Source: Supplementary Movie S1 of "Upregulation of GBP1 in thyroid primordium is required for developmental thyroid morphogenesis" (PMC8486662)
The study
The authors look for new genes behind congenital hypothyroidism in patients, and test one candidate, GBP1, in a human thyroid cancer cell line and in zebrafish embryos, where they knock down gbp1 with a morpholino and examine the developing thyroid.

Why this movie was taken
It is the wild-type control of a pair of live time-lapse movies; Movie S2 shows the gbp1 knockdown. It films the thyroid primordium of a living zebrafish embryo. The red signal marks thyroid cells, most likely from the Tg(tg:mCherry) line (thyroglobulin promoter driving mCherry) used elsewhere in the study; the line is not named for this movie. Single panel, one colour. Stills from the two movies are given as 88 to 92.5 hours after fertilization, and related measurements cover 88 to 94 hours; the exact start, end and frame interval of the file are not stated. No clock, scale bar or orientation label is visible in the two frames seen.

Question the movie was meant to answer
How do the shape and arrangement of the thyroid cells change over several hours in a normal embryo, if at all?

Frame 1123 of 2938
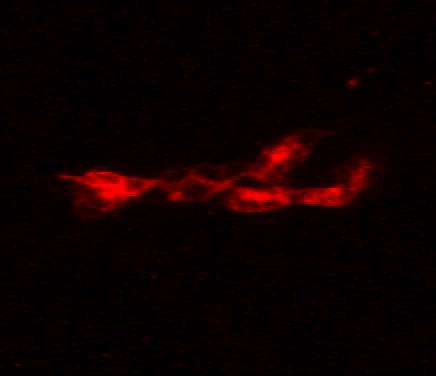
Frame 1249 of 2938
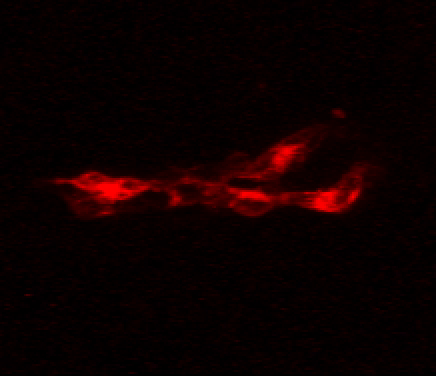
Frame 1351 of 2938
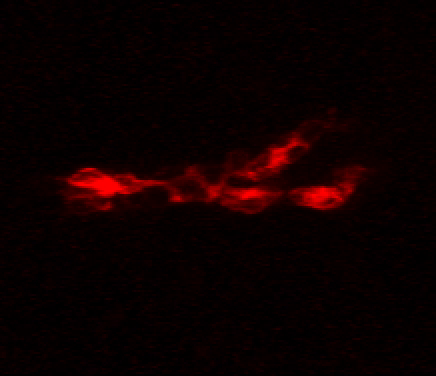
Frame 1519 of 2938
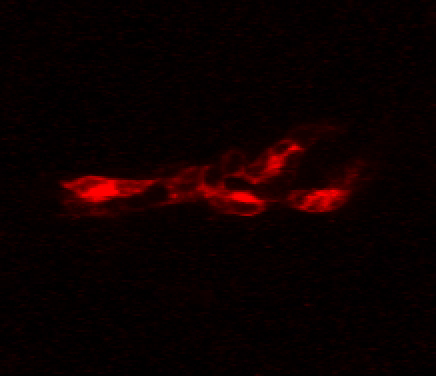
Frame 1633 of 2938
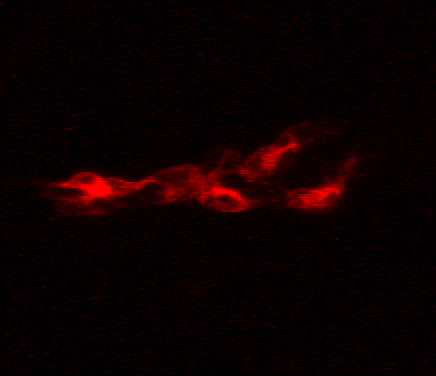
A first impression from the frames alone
The strand breaks into compact clusters joined by thin links, rather than simply persisting or slimming. At 1123-1133 a bright diagonal border runs from the bridge into the upper arm's base, and the lower arm is one band. By 2104-2833 four bodies stand apart: the unforked group, the bridge plus ring, the upper arm and the outer lower group. Dark gaps or faint threads separate both arms from the bridge. The notes follow the lower arm's split, but the upper arm loses its broad contact as well. Mature fish thyroid is known to be loose follicles scattered along vessels rather than a compact gland. My inference is that this is an early step of parcelling the primordium into units, which is a different process from elongation. One plane or projection may hide links out of focus.

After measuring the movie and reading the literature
Young zebrafish thyroid separates into cell clusters
In one normal zebrafish embryo the thyroid strand comes apart into three clumps of cells as it lengthens, a step towards separate follicles that the authors had already described from this same movie.

The main limits first. There is one wild-type embryo, the image is flat, and the movie ends before follicles can be recognised. Whether the gaps are complete in depth, whether each cluster becomes a follicle, and what drives the separation are all untested here.

What is seen. Around frames 956-1249 the strand is one connected piece at 20 of 22 time points, at a mid-level threshold. From frame 2104 it is exactly three pieces at 46 of 46. The lower arm thins at one place and parts: its link to the bridge is never below 40 before frame 1123 (0 of 77) and always below 40 from 2104 (46 of 46). The upper arm parts later, about frame 1900 on (1 of 77, then 45 of 46). The left group and bridge do not part (0 of 77, 0 of 46). Their junction is narrow at 2266-2501 and broad again at the end. The reader's four bodies are therefore three.

What went against it. Both arm links stay above the empty background of about 3-6, so threads or blur remain. At a low threshold only 14 of 46 late time points show three or more pieces, and at high thresholds the count does not rise clearly, because internal borders already divide the strand. Half of the time points before frame 260 already show two pieces. Total signal falls only about 12%, so dimming alone is not the cause.

The gbp1 knockdown stays in one piece at the same threshold throughout, and its lobe links never fall below 49. This is the expected contrast, from one embryo of each kind; at a high threshold the knockdown also breaks up at times.

The best explanation is ordinary separation of thyroid cell groups as the gland elongates. The paper says this of this movie: elongation 'accompanies cluster separation, facilitating the formation of individual follicles (Movie S1 and Fig. 2k)'. Fig. 2k prints stills with arrows for the separation. Figs 4 and S6 link stronger adhesion to a condensed gland with fewer follicles; these support the authors' mechanism, which the movie itself does not test.

The nearest outside paper opened, PMC10700497, describes groups of thyrocytes leaving the primordium to form new follicles. PMC11009301 and PMC8216395 describe related detachment and fission.

What is left as new is small: the order of the gaps, and one junction that broadens instead of parting. The finding is real in this embryo and already reported.

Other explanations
1. Links leave the focal plane or dim. About 10% for the lower arm alone, 20% for the upper arm. For: depth not stated; a faint ring-shaped cell at the upper junction dims as the gap opens; residual signal above background. Against: the lower neck narrows progressively before parting.
2. Bleaching or display scaling, under 3%. Against: about 12% total loss; brightness-scaled count still rises at 20% and, less strongly, from about 2 to 3 at 30%; the left-bridge link brightens meanwhile.
3. Stretching by growth, vessels or surrounding tissue as the force. Not testable here: no vessel label. It competes with active migration as the mechanism, not with the separation itself.
4. Transient fluctuation. About 5% for the arms, which stay apart over all late time points (45 of 46 and 46 of 46). It does fit the left-bridge neck, which broadens again.

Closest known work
Nearest: PMC8486662, the source paper (opened): same movie, same reading. Left over: numbers for each link, the later upper-arm gap, and the left-bridge re-widening, all in one flat movie.
PMC10700497 (passages read): tg:mCherry zebrafish, 50-89 hpf; groups of thyrocytes protrude, migrate over about 7-8 h and separate from the primordium to make new follicles; lower E-cadherin in extending cells. Same process with follicles followed; overlaps slightly in time.
PMC11009301 (passages read): thyrocytes detach from the first follicle and migrate along hypobranchial arteries to form a posterior row; live imaging 56-72 hpf. Same kind of event, earlier.
PMC8216395 (passages read): mouse thyroid model in which endothelial invasion and reduced adhesion cause fission of the epithelial mass. Supports parcelling as a known idea; different animal and no zebrafish imaging found in the passages.

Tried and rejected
Four stable bodies: rejected, 0 of 46 late time points at threshold 50.
First link measurement used every sixth time point and sometimes placed the bridge seed close to the left group; repeated at all time points with a tighter, drifting seed window, with the same result.
High thresholds (70, 90, 40% relative): not useful as a separation measure, since internal borders break the strand early; at 40% the knockdown also splits into two for part of its movie and rejoins. These count against a threshold-free claim.
Dimming as sole cause: rejected.
Vessel-guided parcelling and follicle fate: could not be tested.

